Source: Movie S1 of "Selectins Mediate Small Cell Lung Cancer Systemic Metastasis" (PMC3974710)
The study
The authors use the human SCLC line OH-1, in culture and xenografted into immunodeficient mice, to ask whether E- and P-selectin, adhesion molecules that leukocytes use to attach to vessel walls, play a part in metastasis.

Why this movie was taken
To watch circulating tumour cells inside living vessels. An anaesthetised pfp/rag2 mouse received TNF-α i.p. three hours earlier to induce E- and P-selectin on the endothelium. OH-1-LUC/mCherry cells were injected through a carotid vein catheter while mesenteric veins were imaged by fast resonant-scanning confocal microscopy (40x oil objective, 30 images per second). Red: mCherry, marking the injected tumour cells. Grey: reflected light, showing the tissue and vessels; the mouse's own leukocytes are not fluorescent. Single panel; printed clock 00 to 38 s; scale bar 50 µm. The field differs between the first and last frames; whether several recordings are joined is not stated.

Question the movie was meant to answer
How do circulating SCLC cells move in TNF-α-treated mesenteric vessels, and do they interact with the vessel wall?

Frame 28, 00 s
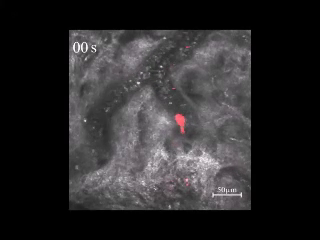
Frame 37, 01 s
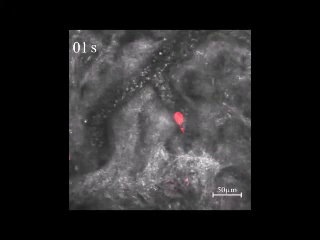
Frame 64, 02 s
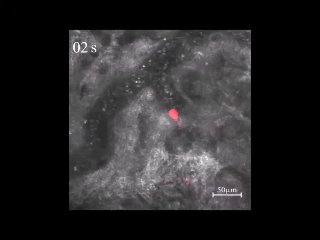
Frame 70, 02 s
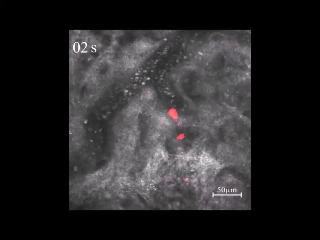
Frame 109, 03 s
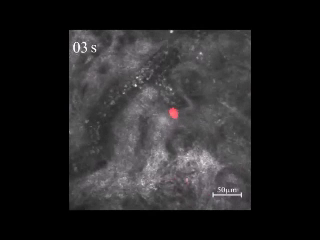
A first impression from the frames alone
One tumour body travels by stop-and-go along venule walls for over 30 s while blood keeps moving. Seen: the mCherry-positive body brakes on entry, creeps, holds for about two seconds, creeps at 2-4 µm/s, then alternates near-halts with runs of about 10-30 µm/s across several vessel segments. Reflective blood particles nearby are replaced from view to view. Established: leukocytes on inflamed endothelium roll on E- and P-selectin with similar irregular steps. Inference: an SCLC cell or small cluster may carry usable selectin ligands. The rhythm is more like intermittent rolling than a single tether or firm arrest. Slow near-wall flow, an aggregate dragging on the wall and non-selectin adhesion remain possible.

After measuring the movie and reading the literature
One lung cancer cell creeps along vessel wall
One fluorescent lung cancer cell (or tiny clump), out of roughly twenty red objects seen, crept through small veins for about 35 seconds at mostly 2 to 25 micrometres per second while blood streamed past; the paper already shows this same cell as rolling, though it moves more slowly than the range of tumour-cell speeds the paper plots.

A tumour cell held by endothelium should move far more slowly than the blood beside it, for longer than a chance collision. One body here does so; about 18 other red objects do not stay long enough to show it. What holds it back was not tested: the imaging has no selectin blockade, no selectin-null host and no TNF-free host.

After aligning frames to the tissue I followed the body from frame 21 to 1089: about 470 µm of path in 35.5 s. It braked from ~17 µm/s, crept near 2 µm/s for over six seconds, reached 25 µm/s at the junction, then slowed and ran again. It rarely stopped, so 'uneven creeping' fits better than 'stop-and-go'. The tissue registers across the field jumps, so the recording is continuous. The fine rhythm is less secure than the slow progress: speed covaries with field motion (rho 0.60 at 2-9 s) and, after 20 s, with focus-dependent red area (-0.51).

Was the blood itself slow? Before the body arrived, particles in the same limb ran at about 107-160 µm/s, and one small red object passed at 42-154 µm/s, faster beyond, before slowing to 47 µm/s in the trunk. During the creep the flow is aliased and has no number. In frames 131-260 the image next to the body's lumen face had changed as much after 67 ms as after a second, at over twice the tissue level at short lag; in frames 67-130 the contrast is weaker. My earlier correlation test was less decisive than it looked, since its tissue side also fell to zero at the next lag.

The moving band at the resting site is ~25 µm wide, wider than the 15-18 µm body but not by much. With its lengthening, partial squeezing in the first nine seconds remains possible; slow travel through later segments favours adhesion. Selectins are plausible: most OH-1 cells bind E-selectin, fewer bind P-selectin, and the creep matches HT29 cells on pure E-selectin.

The finding is not new. Fig. 3A of the source paper is this very cell, called rolling. What the paper leaves out is that its example differs from its statistics: this cell averages 7.5-10 µm/s over that interval, whereas Fig. 3B spans ~55 to ~770 µm/s for tumour cells and ~50 for leukocytes. It may be an outlier or a small cluster, or many plotted events may be weak contacts. One body cannot decide; per-cell velocities with selectin blockade would.

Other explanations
1. Slow near-wall flow without adhesion, ~7 %. For: blood speed at the same wall distance was not measured during the creep; raw correlation near the body stays 0.61-0.77; the small red object also slowed in the trunk. Against: content changes fully in 67 ms in frames 131-260; a body ~15-18 µm wide cannot sit in a near-stagnant film (inference). 
2. Wedging or squeezing in the side limb, ~15 % for the first 9 s. For: tail, progressive lengthening; at the resting site the moving-particle band is only ~14 px (25 µm) wide, against ~20 px (36 µm) a little further on (my reading of the profiles). Against: still wider than the body, moving contents beyond it, and slow travel continues >20 s in later segments. 
3. Non-selectin bonds (ICAM-1, VCAM-1, platelets, leukocytes) as main bond, ~25 %. For: ICAM-1 and VCAM-1 carry rolling, tethering or firm adhesion of other tumour lines in flow chambers. Not separable here. 
4. Registration, stage or focus artefact: <3 % for the whole track, ~40 % as a contributor to the speed variation.

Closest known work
Nearest: PMC3974710 (opened; the source) shows this same cell as rolling on TNF-treated venules. Left as new: only the speed trace of one cell and its mismatch with Fig. 3B. 
PMC2822933 (opened): HT29 colon cells roll on E-selectin at 1.6-2.4 µm/s and tether loosely on P-selectin; same slow speed, other cell, flow chamber. 
PMC10511166 (opened): SHP-77 SCLC cells adhere to and roll on E-selectin more slowly than NSCLC lines; same tumour type, in vitro. 
PMC5663538 (opened): colon-line rolling persistent on E-selectin, less so at low P-selectin; in vitro. 
PMC9077315 (opened): sLeA/X-positive tumour lines bind E-selectin firmly, negative lines roll or tether; ICAM-1 and VCAM-1 contribute; flow chamber. 
PMC4322988 (opened): prostate cells rolling on E-selectin in microchannels. 
PMC3874033 (search abstract only, not opened): patient prostate tumour cells interact with E-selectin under flow.

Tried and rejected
PIV and line correlation during the creep: mostly at noise level because 15 samples/s aliases the flow; no speed given. Mean-subtracted correlation as proof of blood renewal: withdrawn as main evidence because the tissue side also loses correlation at lag 2; replaced by rms change against lag. Trunk kymographs for slow non-fluorescent rollers: no clear tracks, no positive control, so no local leukocyte speed and no evidence of absence. Joined recordings: rejected, tissue registers across the jumps. Apparent slow small red objects near (168,82) at frames 587-609 and 875, and at (186,175): set aside as fixed tissue spots because they recur at the same place. A red object at frames 69-71 just below the body moves at ~268 µm/s and is gone by frame 73.

